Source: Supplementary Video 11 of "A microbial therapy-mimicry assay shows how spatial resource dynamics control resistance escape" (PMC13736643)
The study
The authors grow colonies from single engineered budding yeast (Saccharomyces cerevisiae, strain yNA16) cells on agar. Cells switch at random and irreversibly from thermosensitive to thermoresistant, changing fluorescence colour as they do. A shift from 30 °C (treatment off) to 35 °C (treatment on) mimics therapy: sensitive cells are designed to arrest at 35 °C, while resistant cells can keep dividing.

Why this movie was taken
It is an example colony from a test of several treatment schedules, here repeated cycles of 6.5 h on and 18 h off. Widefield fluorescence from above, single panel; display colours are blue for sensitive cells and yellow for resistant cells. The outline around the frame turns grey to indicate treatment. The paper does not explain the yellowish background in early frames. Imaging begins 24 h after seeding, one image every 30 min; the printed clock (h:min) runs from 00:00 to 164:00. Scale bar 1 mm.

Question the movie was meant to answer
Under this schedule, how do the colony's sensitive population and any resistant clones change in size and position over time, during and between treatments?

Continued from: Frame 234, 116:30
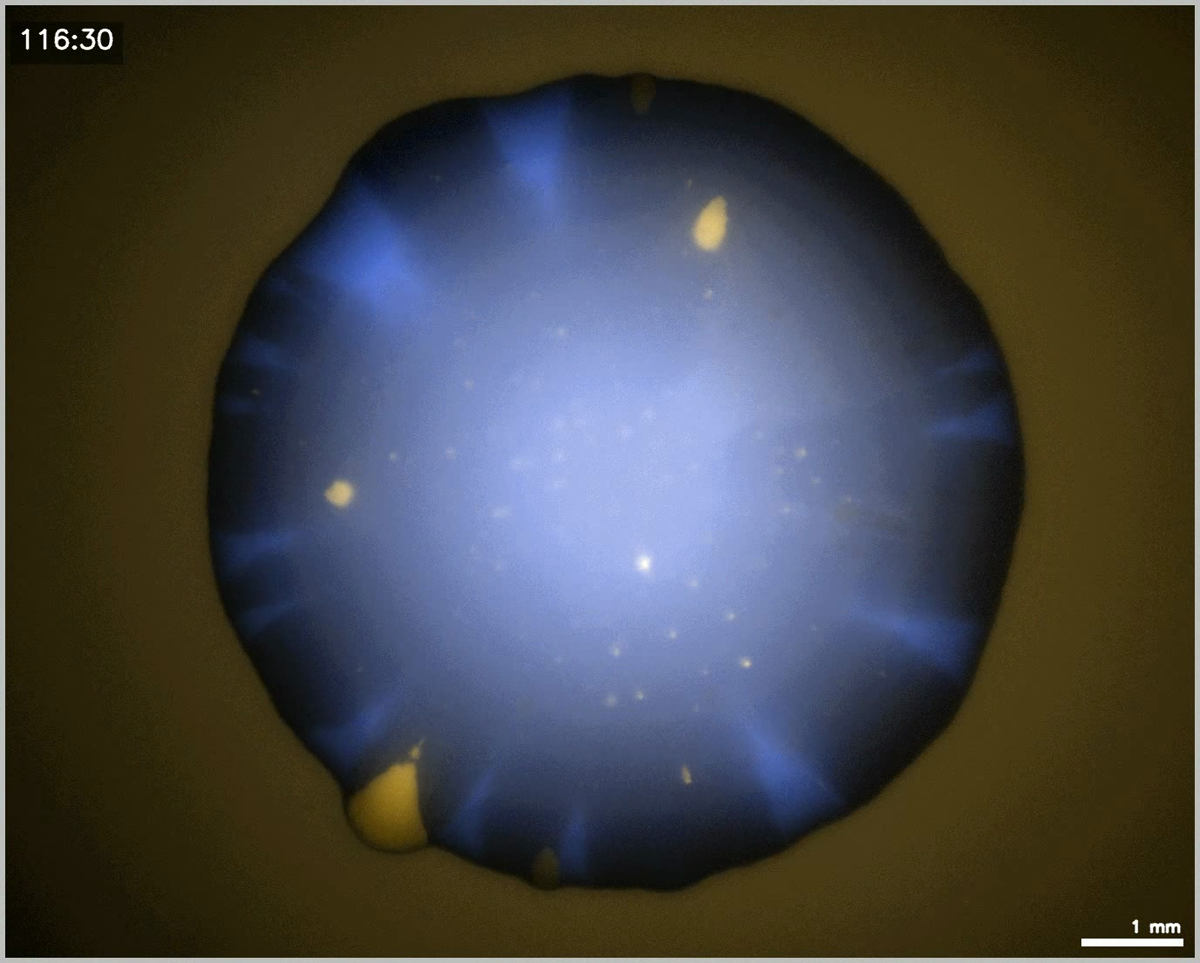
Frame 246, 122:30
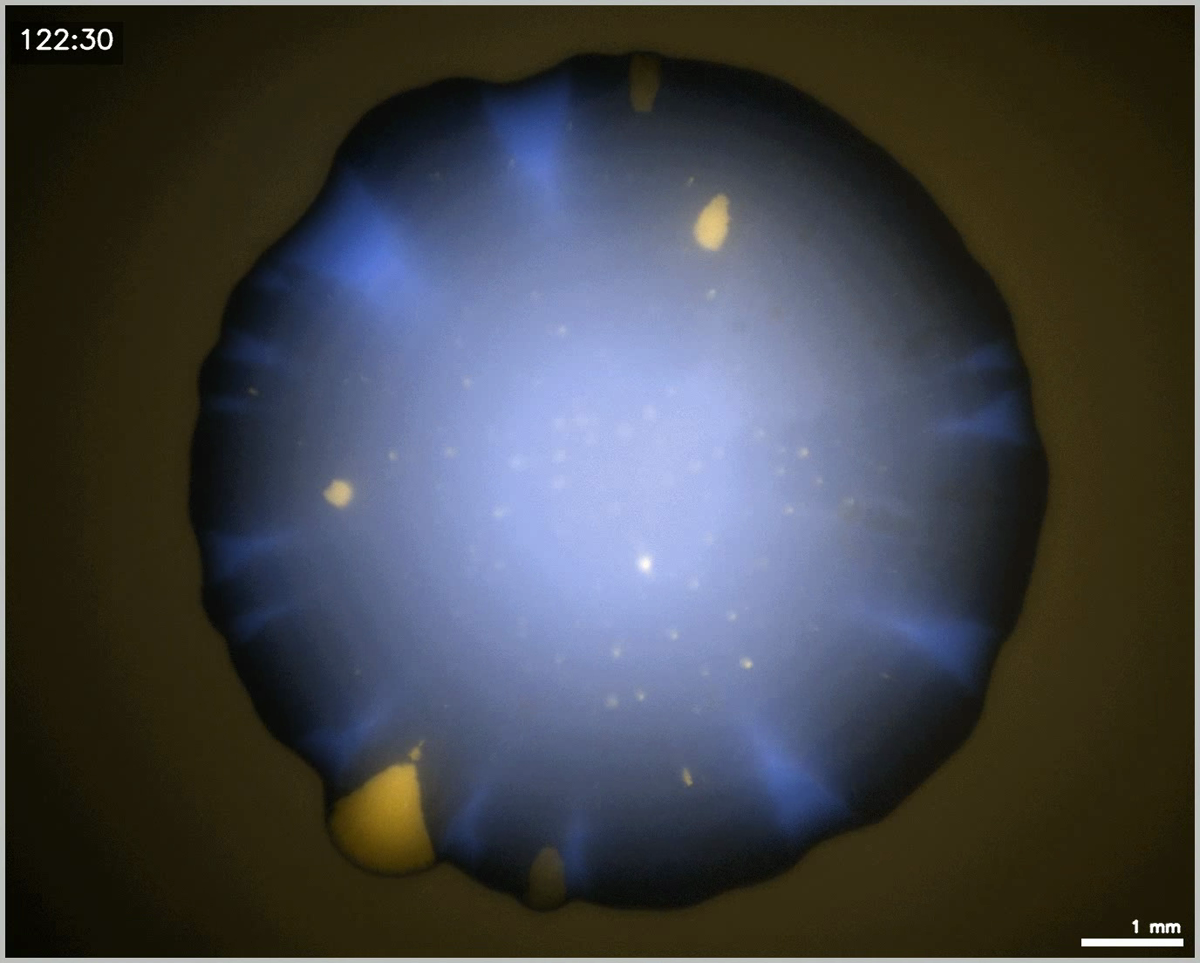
The sensitive cells keep driving the front through nearly the whole fifth pulse, weakening only towards its end. The rim moves out by about 0.2 mm in 6 h, at roughly 35 µm per hour until 118:30 and about 27 over the last 2 h, leaving the colony about 8.6 mm across. The border is still grey. Almost a full pulse thus passes with only a partial slowdown, consistent with slow loss of the thermosensitive function.

The resistant lobe widens from about 0.8 to 1.1 mm, and its tip, at nearly 40 µm per hour, outpaces the sensitive rim. A complete sensitive stall is thus not required: once it protrudes, its convex edge probably gives its cells fresh agar and room to spread around their neighbours. Its tip also moves slightly faster than the 35 µm per hour of the preceding break, so warmth may speed its division, though this is a guess.

The two fainter rim clones lengthen from about 0.4 to 0.6 mm, broaden slightly and begin to bulge by about 0.05 mm. Interior clones change little, again tying resistant gains to the nutrient-rich front.

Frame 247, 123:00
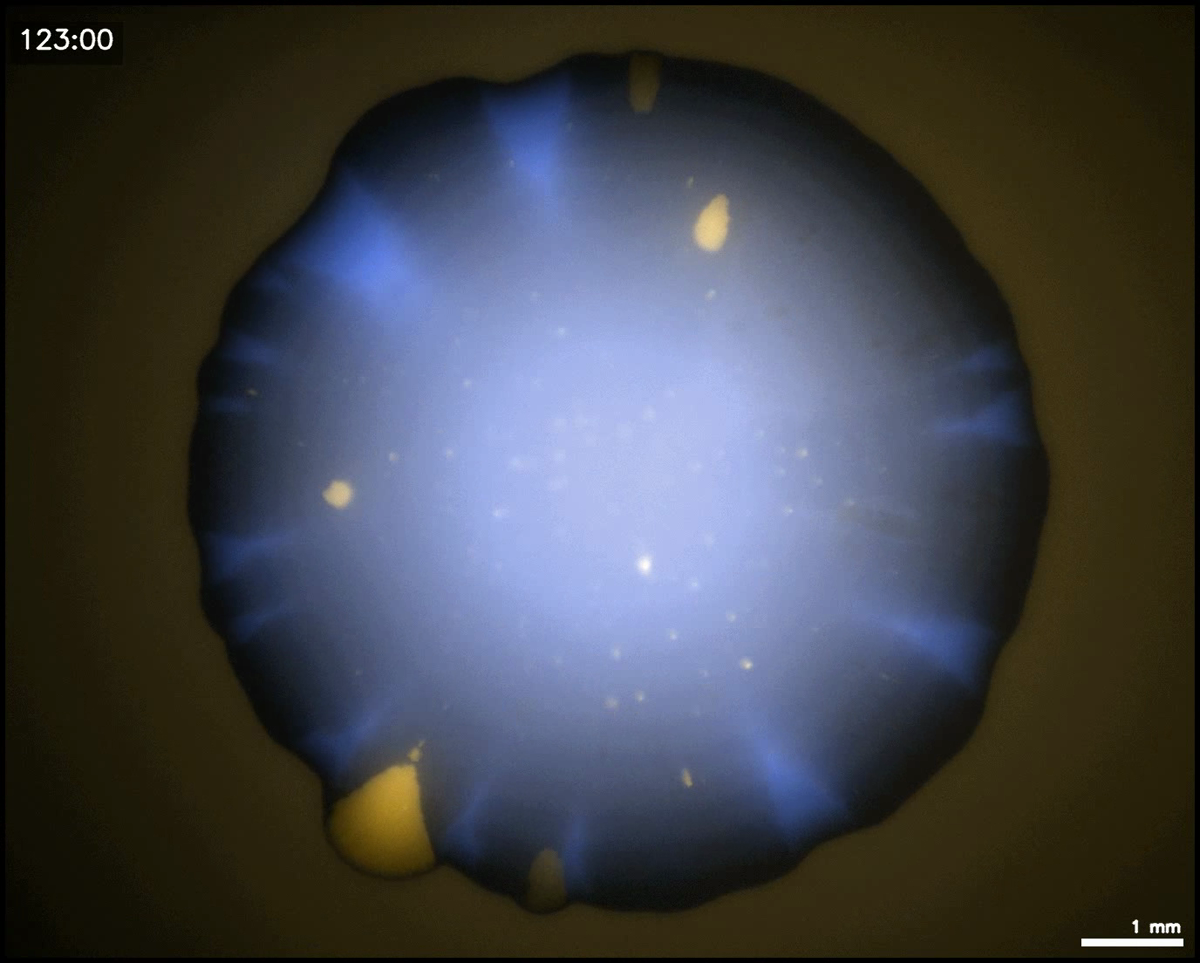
The sensitive cells have just entered their fifth break, since the grey border is gone, but half an hour is too short to show any response to cooling. The rim moves out by only about 10–20 µm, which is within measurement error and cannot separate continued growth from the start of a stall. The break begins 24.5 h after the previous one, matching the full cycle. In earlier cycles most of the stall came after this point, probably because thermosensitive function takes hours to lose and then to rebuild, so the real cost of this pulse should fall in the coming hours.

The resistant lobe and the two fainter rim clones keep their outlines and still reach fresh agar, so all three are placed to gain if their sensitive neighbours stop. The lobe is better placed than any resistant clone at the start of an earlier break, because it already protrudes. The interior clones stay unchanged behind the front.

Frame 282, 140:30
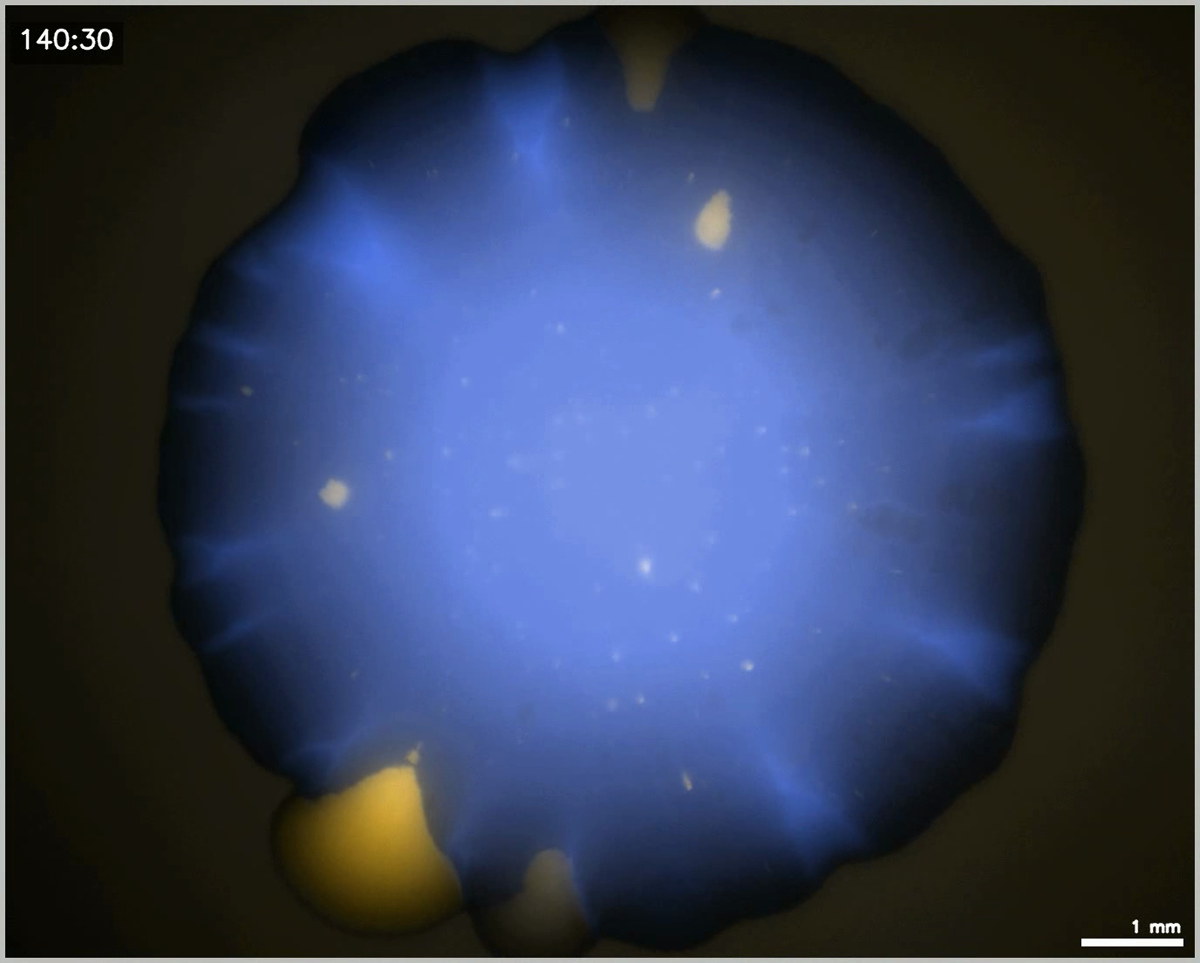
The fifth break costs the sensitive cells far more ground than the heat did, and this time all three rim clones profit. The sensitive front slows to about 16 µm per hour between 126:00 and 132:00, half its pace in heat, then recovers to nearly 30 by 140:30, leaving its part of the colony about 9.3 mm across as the sixth treatment begins.

The resistant lobe advances about twice as fast as the sensitive radius, averaging roughly 35 against 19 µm per hour, and widens from 1.1 to nearly 1.9 mm. The two fainter clones start flaring around the stall, spreading from 0.3–0.4 to about 1 mm wide or more. Their trumpet shapes probably record the release: narrow while flanked by dividing neighbours, broad once those neighbours slowed. Resistant cells now hold roughly 15% of the rim, about double their earlier share, and two clones almost pinch off the sensitive cells between them. That strip will probably lose access to fresh agar, so recovered function may not rescue it.

The interior clones hardly grow.

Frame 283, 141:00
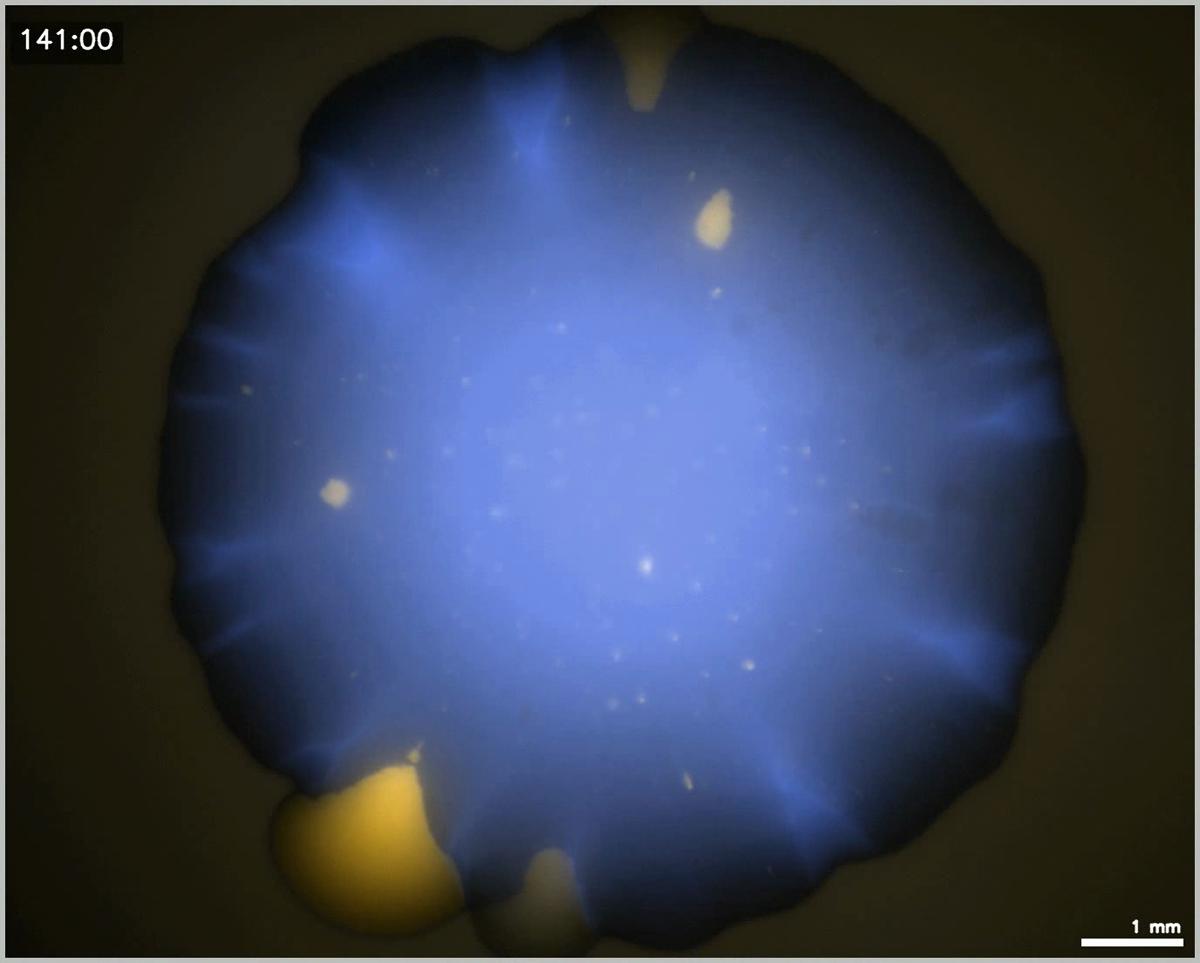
The sensitive cells are in the first half hour or so of the sixth treatment, and neither population responds visibly. At 25 µm per hour the rim would move only about 12 µm, too little to measure here, so growth and arrest cannot be told apart. Earlier pulses did not slow the front this early either, probably because dividing cells lose the thermosensitive function gradually.

The resistant lobe and the two fainter rim clones keep their shapes and still reach fresh agar. The sensitive strip between the lobe and its nearest resistant neighbour remains narrow but open, so those cells have not yet been cut off. The dozens of interior resistant specks stay in place without enlarging. Switching has thus left many resistant lineages, but most appear to be trapped behind the front.

The centre looks slightly paler, which is more likely the fluctuating resistant-channel background than new switching, since no new clones appear there.

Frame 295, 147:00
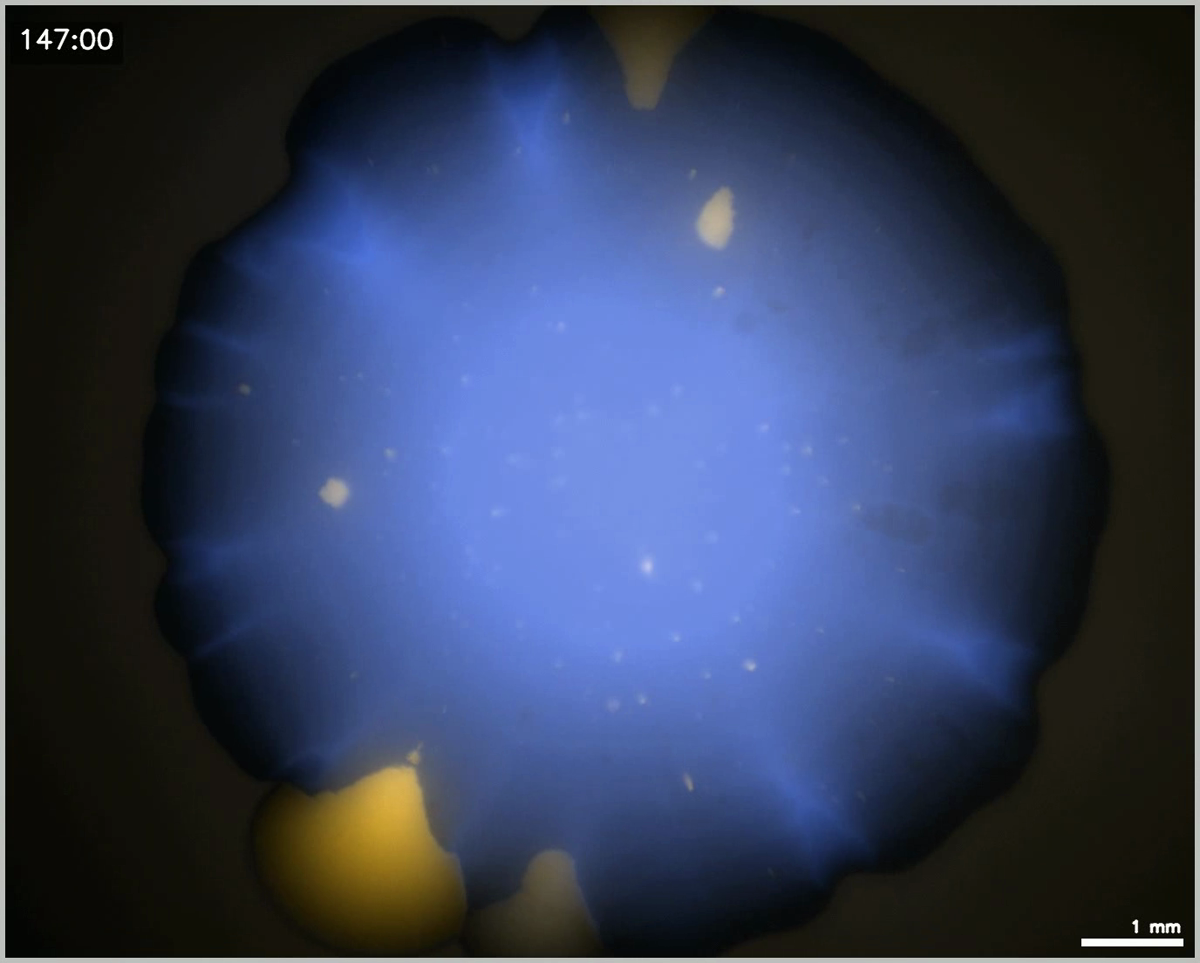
The sensitive cells again keep driving the front through almost a full heat pulse, but slacken before it ends. Their rim advances at roughly 34 µm per hour early in the pulse and 26 in its last 2 h, bringing their part of the colony to about 9.7 mm across while the border is still grey. As in earlier cycles, this suggests that dividing cells lose the thermosensitive function too gradually for most of the arrest to show before cooling.

The resistant lobe widens from about 1.9 to 2.1 mm or more, and its tip advances at about 40 µm per hour, faster than the sensitive rim and slightly faster than its own 33–36 in the preceding break. Heat therefore does not hold it back and may speed it, but its lead over its neighbours still builds more slowly per hour than when they were stalled. Its flank now appears to meet the nearest resistant clone, leaving the sensitive strip between them closed or nearly so. Those cells have probably lost fresh agar, whatever their recovery from heat. The two fainter clones also broaden, but their outer edges have left the field.

Interior clones stay nearly the same size, still limited by position rather than temperature.

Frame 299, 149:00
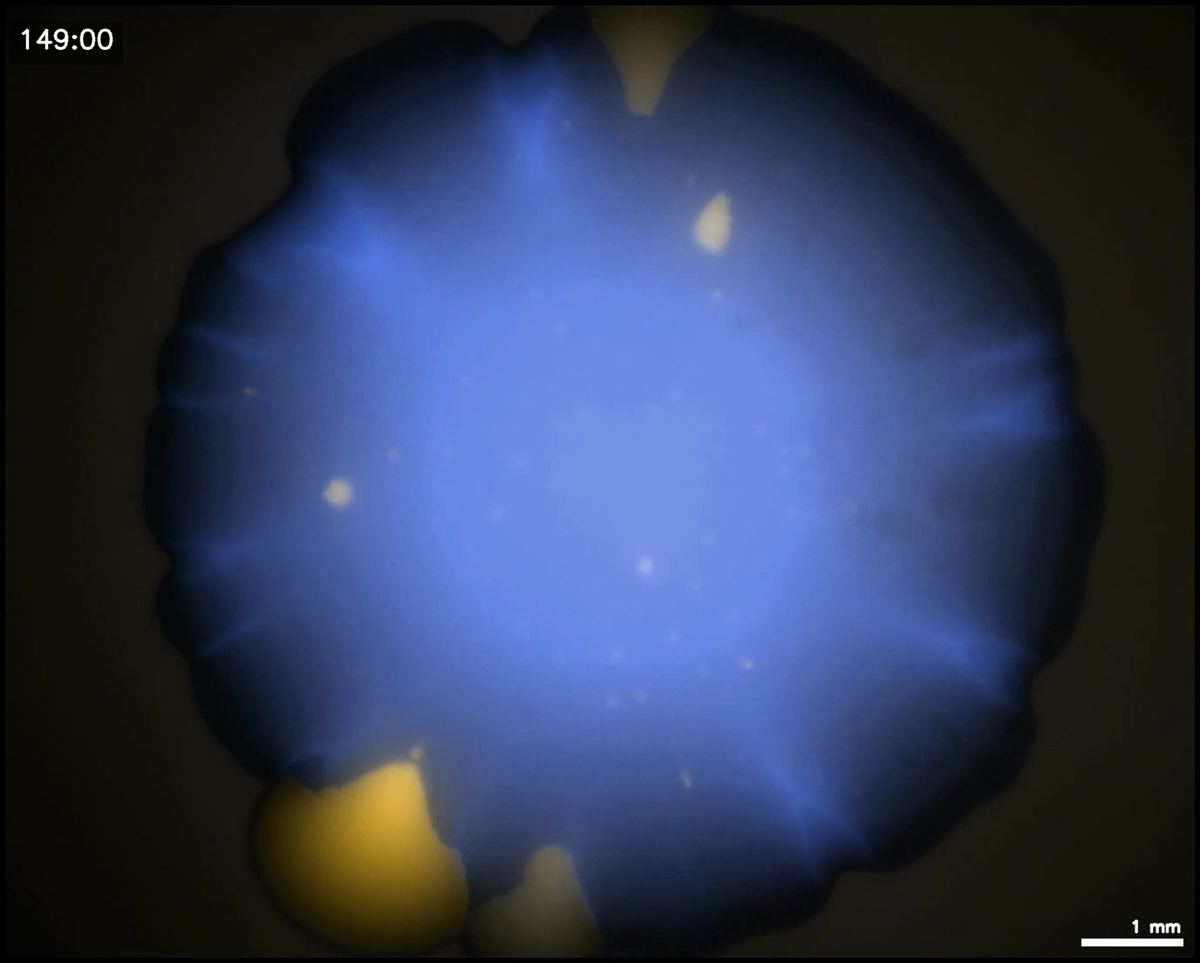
The sensitive cells have entered their sixth break and are slowing, though they have not stalled. Grey is gone from the border by 147:30, and the rim creeps outward by only about 30 µm between 147:00 and 148:30, roughly 20 µm per hour against about 26 late in the heat. That is close to the measurement limit, but it continues the decline that began during the pulse and fits the earlier cycles, when most of the slowdown followed cooling, probably because thermosensitive function takes hours to lose and then to rebuild.

The resistant lobe gains at most a few tens of micrometres in width, so its advantage should depend on the stall still to come. The strip of sensitive cells beside it remains closed or nearly so, and the interior clones stay where they were.

At 149:00 the colony seems to shrink slightly and many interior specks fade, but rim and interior clones shift inward together in one frame as detail blurs, so this is a focus change, not loss of cells or resistant lineages.

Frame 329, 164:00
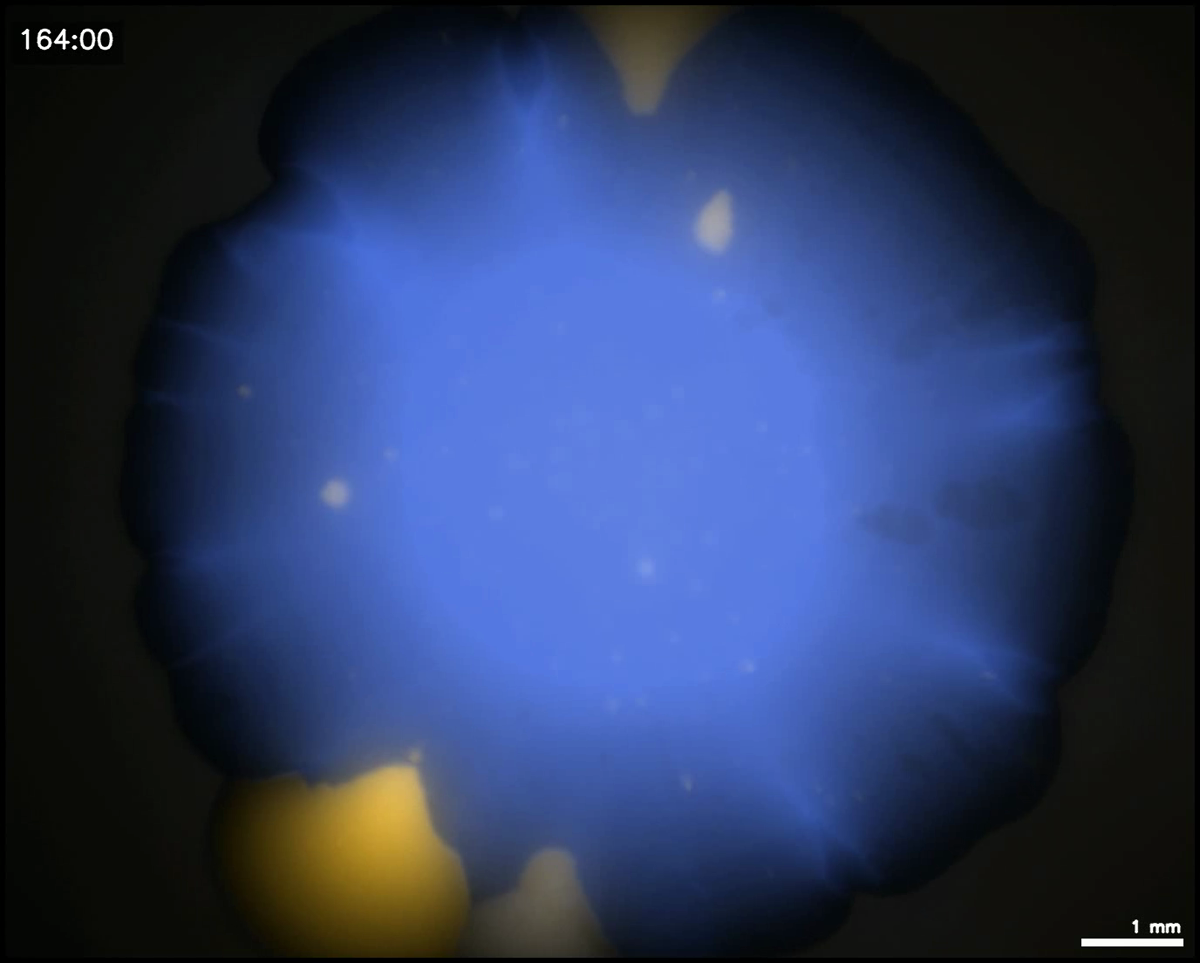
The sixth break again holds back the sensitive cells after the heat has ended. After allowing for the focus shift at 149:00, their rim averages about 15 µm per hour, half its pace during treatment. A slightly faster final step hints at recovery, with their part of the colony about 9.9 mm across.

The resistant lobe's free flank advances roughly 25 µm per hour, and the lobe widens from 2.1 to 2.5 mm. Growth is one-sided: its flank against the neighbouring clone barely moves, and the sensitive strip between them stays sealed off, as expected once cells lose fresh agar. The top clone broadens modestly; the field cuts off the outer edges of all three. The interior clones do not grow.

Fixed patches of weaker sensitive signal become clearer behind one stretch of rim. They lack resistant signal, so they are probably dim variants or surface relief rather than switched clones.

The recording thus ends with sensitive cells still the majority, but with resistant growth concentrated in the few lineages that reached the rim.

